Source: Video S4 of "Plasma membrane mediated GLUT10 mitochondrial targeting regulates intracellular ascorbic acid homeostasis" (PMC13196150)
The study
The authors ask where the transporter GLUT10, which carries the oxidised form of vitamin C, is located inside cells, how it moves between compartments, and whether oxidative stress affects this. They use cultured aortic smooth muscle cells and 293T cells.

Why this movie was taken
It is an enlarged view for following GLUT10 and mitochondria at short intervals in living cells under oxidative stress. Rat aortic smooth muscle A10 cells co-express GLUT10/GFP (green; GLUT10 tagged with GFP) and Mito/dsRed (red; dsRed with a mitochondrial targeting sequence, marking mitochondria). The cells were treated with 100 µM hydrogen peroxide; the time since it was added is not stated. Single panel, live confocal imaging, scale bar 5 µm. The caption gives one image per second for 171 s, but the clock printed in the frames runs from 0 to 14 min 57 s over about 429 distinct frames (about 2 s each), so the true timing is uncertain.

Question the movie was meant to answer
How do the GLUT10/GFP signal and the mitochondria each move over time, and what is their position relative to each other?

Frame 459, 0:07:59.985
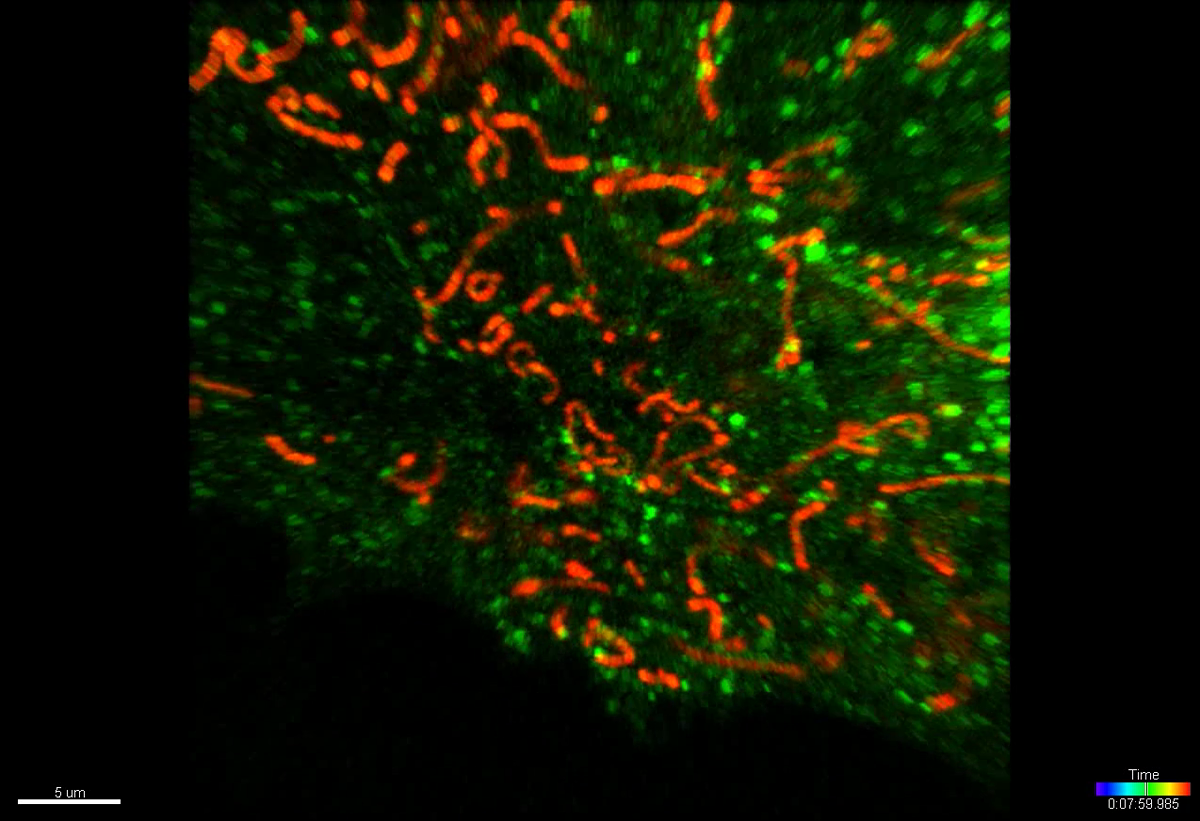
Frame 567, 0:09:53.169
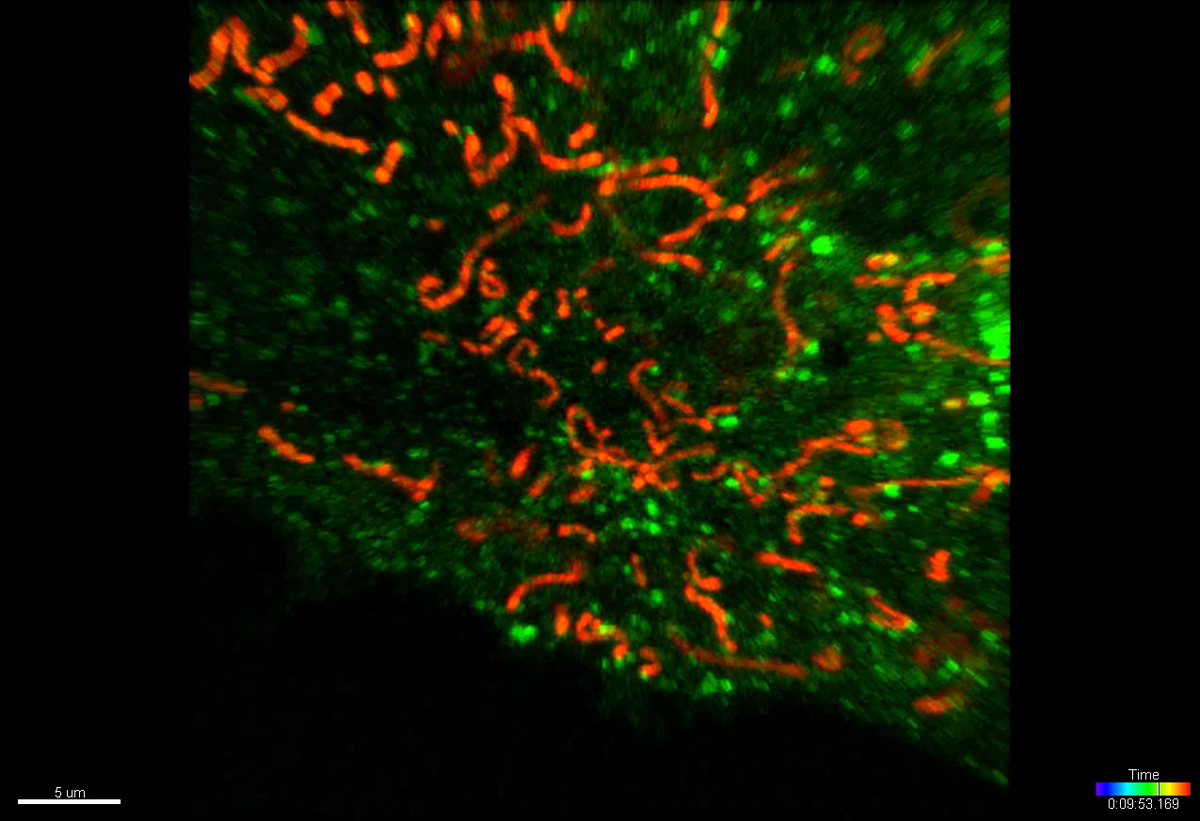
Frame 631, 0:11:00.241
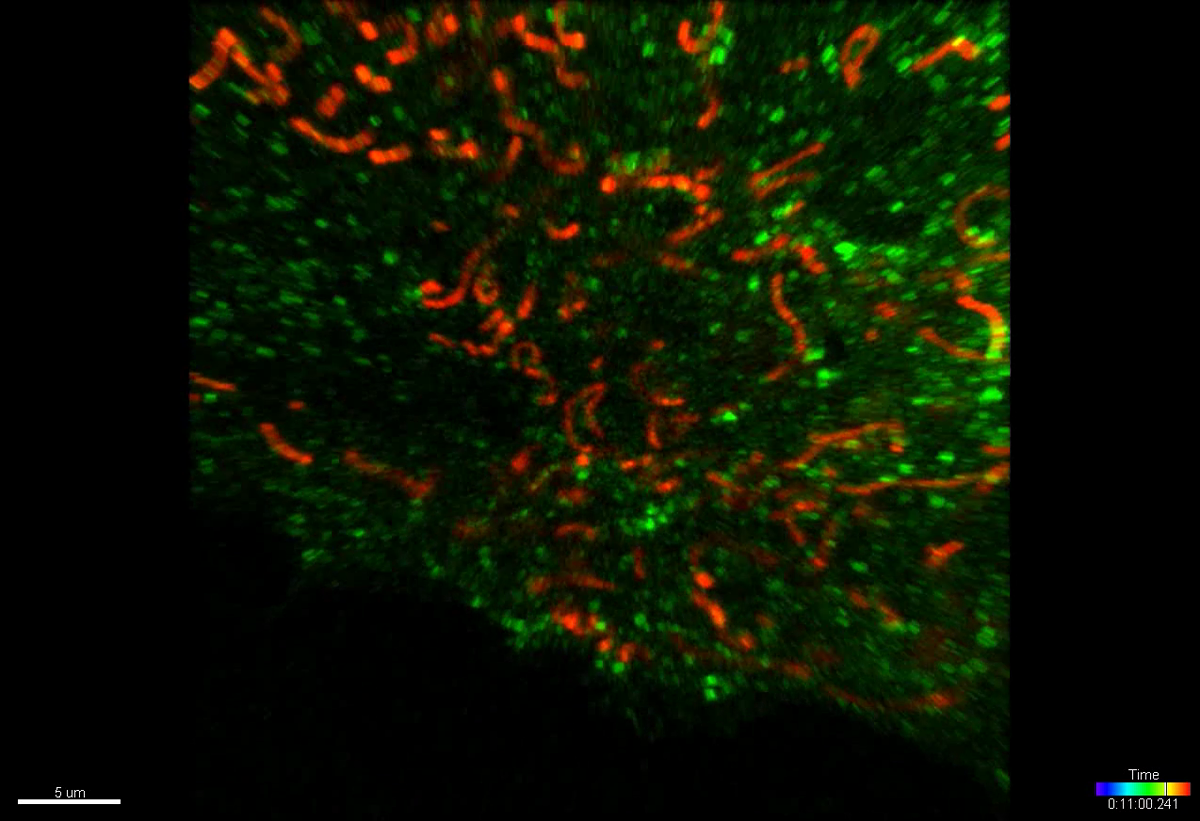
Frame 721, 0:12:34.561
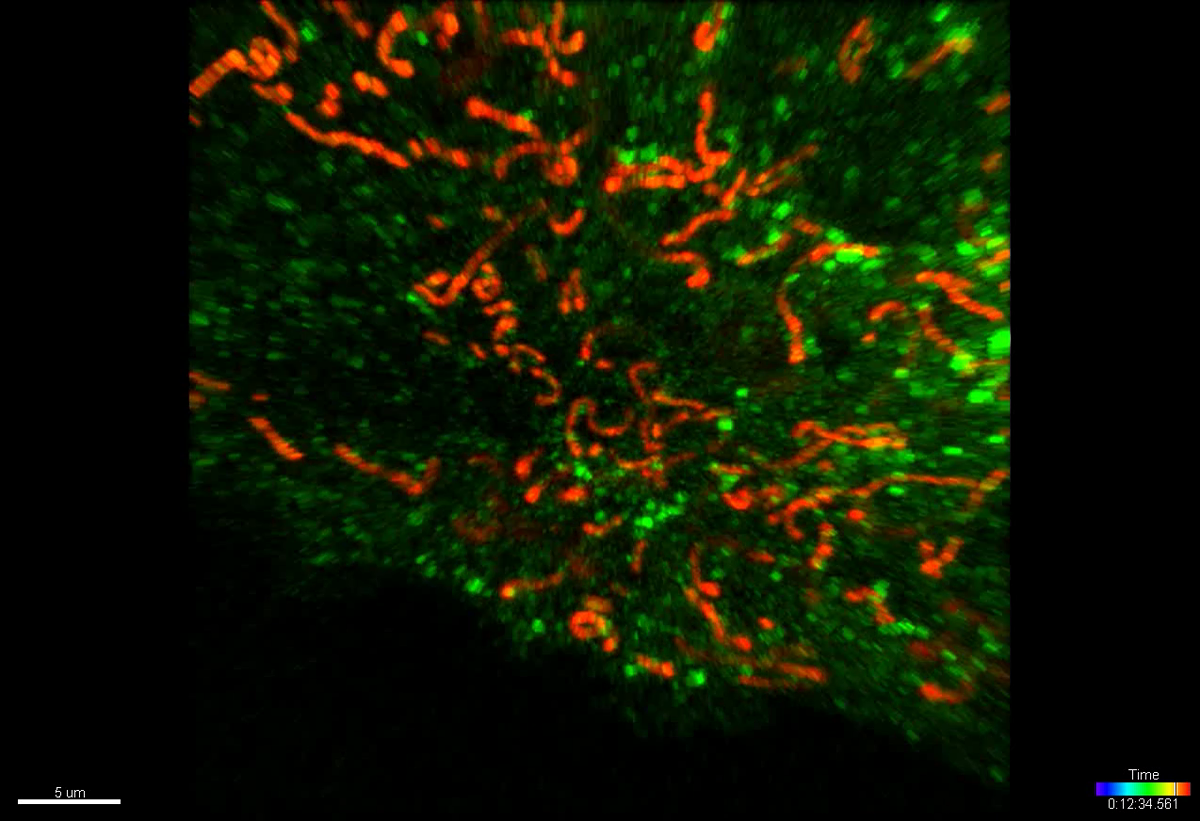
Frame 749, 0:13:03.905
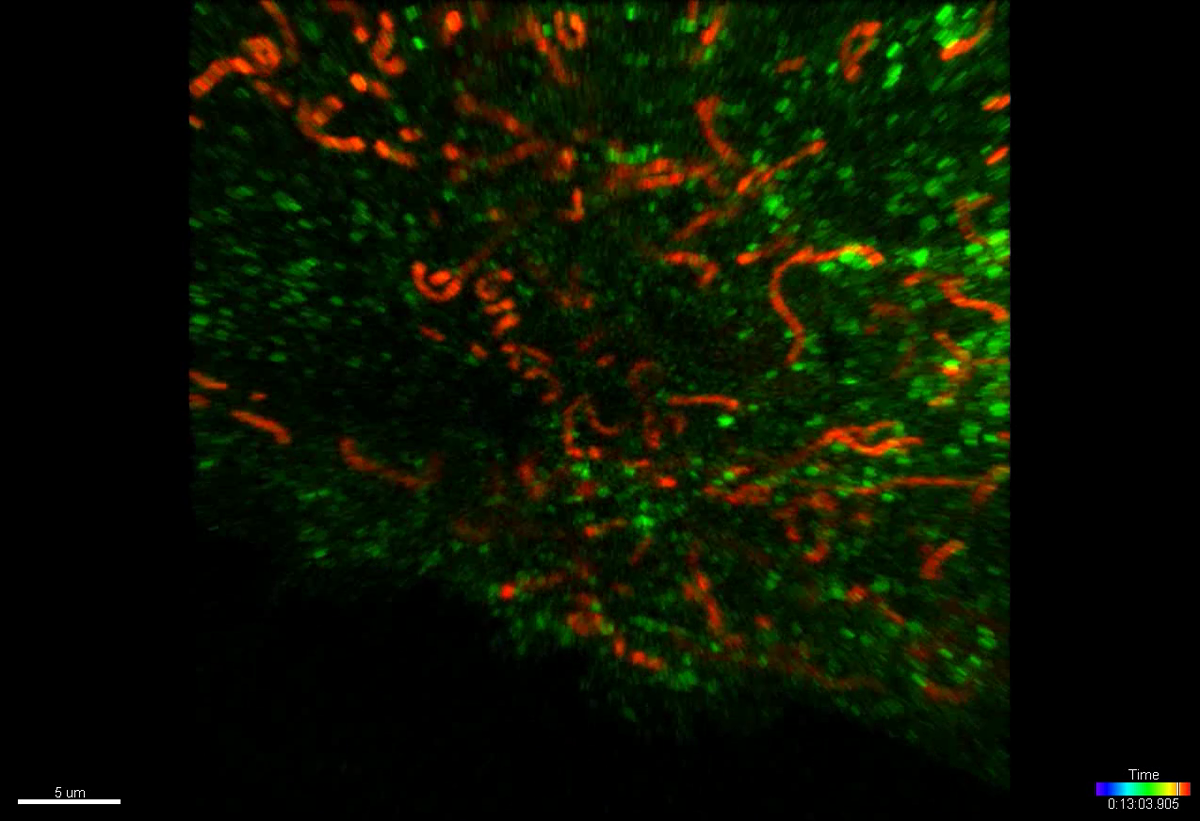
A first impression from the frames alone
One mitochondrial end stays pinned at a GLUT10-marked spot while the other end swings and changes partners. Seen: from about 7:41 to the end the tubule's lower end stays within roughly a micron. Its upper end meets the cluster, separates, rejoins, forms the S-shaped strand and separates again. One or more GLUT10 spots lie at or just beside the lower end in most sampled frames (for example 459, 490, 563, 587, 612, 636, 661, 808, 832). The notes describe side attachment and docking at separate moments, but not one continuous anchored end. Inference: the end may be tethered, to ER, an endosome or the round structure, with GLUT10 membrane at the anchor, and the free end may be explored by motors. Focal drift and chance neighbours could inflate the GLUT10 association.

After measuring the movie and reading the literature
Mitochondrial tubule: steady base, roaming tip, nearby GLUT10 spots
In one mitochondrial tubule in one cell, the base stayed beside a dark round space while the upper tip moved and met other mitochondria; transporter-bearing spots gathered near the base, but the base was at least as still minutes earlier when almost no spots were there, and most other still mitochondrial ends have none.

This concerns one tubule in one cell. Its upper part moves more than its base: over 209 of 209 frames the sideways scatter falls from about 0.6 µm near the top to 0.15-0.20 µm near the base, and in the clearest free-tip interval the tip's mean squared displacement was about five times the base's. In another interval the difference was small. The upper end meets, leaves and rejoins neighbours, but touching, crossing and fusion cannot be separated.

The reader's picture needs correcting. The quietest level is mid-shaft. The lower 'end' is a fork or kink whose foot comes and goes, so the literal lowest point wanders about 1.6 µm. And the story starts earlier. The mitochondrion lies beside the dark space from frame 1. Between frames 341 and 351 a branch grows about 2.5 µm, waits, and at 419-421 a faint bridge reaches the upper cluster. The roaming end is a new branch tip; the steady end is the remaining body. This resembles published dynamic tubulation; the motor was not tested.

GLUT10 spots are enriched near the shaft base after 441: 57% of frames within 0.5 µm, against 15% for shifted positions, with 0 of 48 controls as high. A branch-point measure is weaker: 37-39%, with 3 of 24 and 0 of 24 controls as high, and the point was found in under half of the frames.

Anchoring by GLUT10 membrane is not supported. In frames 1-160 the tracked fork was very still (SD 0.05-0.16 µm) with a spot in only 0-3% of frames, below controls. Across 831 end tracks, mobility and GLUT10 occupancy above local control were unrelated, and 49 of 81 long-lived still ends had almost none. Against this reading, GLUT10 was often within 0.75 µm during 161-440, before and around tubule formation, and the site shifted by about 1 µm, so a later contribution remains possible. The dark space may hold both, but it has no marker.

There is no independent repeat: mmc5 is the same recording and mmc3 is hourly. The paper reports vesicles stopping at mitochondria and says tethering cannot be resolved. I judge this a known kind of mitochondrial behaviour with an unexplained local enrichment at one base. Next test: image ER, endosome and lipid-droplet markers across many tubules and ask whether vesicles arrive before bases become still.

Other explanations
1. GLUT10-bearing endosome or ER membrane anchors the base (about 10%). For: occupancy 0.57 against 0.15, 0/48 controls. Against: fork still with 0-3% occupancy in frames 1-160; no relation across 831 end tracks; spot and base steps uncorrelated, r about 0.00. Step tests of this kind are dominated by localisation noise, so the last point is weak.

2. The dark round space (perhaps a lipid droplet or vacuole) holds both mitochondrion and vesicles (about 25%, compatible with the best account). For: present beside the mitochondrion in the early and late frames viewed; smoothed x positions correlate 0.66; spots at 0.68-0.85 per µm² on its mitochondrial side against 0.32 background. Against: slow drift could give this correlation; spot position does not follow the void (r 0.11 and -0.11); no marker.

3. Chance in a crowded area (about 15%). For: single control positions reach 0.89 in frames 161-360 and 0.46 after 441; 6 of 114 long end tracks have 0.8 or more occupancy within 0.75 µm; 3/24 controls match the branch-point measure. Against: 0/48 for the shaft base.

4. Focus or drift artefact (under 5% for the geometry). Focus dips recur after 441 and can create gaps in spot detection; drift is too small to produce the contrast between ends.

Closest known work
Nearest: PMC7478960 (opened, passages): thin tubules rapidly extend from the tip or side of mitochondria and fuse with others, driven by KIF5B, frequently at ER contacts. Same: side-branch extension and apparent joining. Differs: no GLUT10 or peroxide. Left as new: only a local GLUT10 enrichment near one tubule's base.

PMC5847334 (opened, passages): early endosomes stay close to mitochondria for 3-5 min; contacts increase with oxidative stress. Same: minutes-long neighbours. Differs: the passages read do not compare the two ends of a mitochondrion.

PMC10890933 (opened, passages): transient endosome-mitochondria contacts and organelle speeds; iron transfer in cancer cells.

PMC13196150, the source paper (opened, passages): follows vesicles, not mitochondrial ends.

PMC10998583 (title and abstract only): tail-like tubule protrudes and disconnects; disconnection from the base was not established here.

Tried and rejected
First ridge trace used a wrong x band and followed neighbours; redone. Base position is clipped at y=349, so its y scatter is meaningless. Applying the late base position to frames 1-440 was replaced by fixed fork positions, then by a tracked branch point; the branch point is lost in many frames after 160. Automatic tip length broke at dim gaps, so extension timing is read by eye. Upper-tip values are capped when the tip is joined. The endosome-transferrin paper sought was not found.

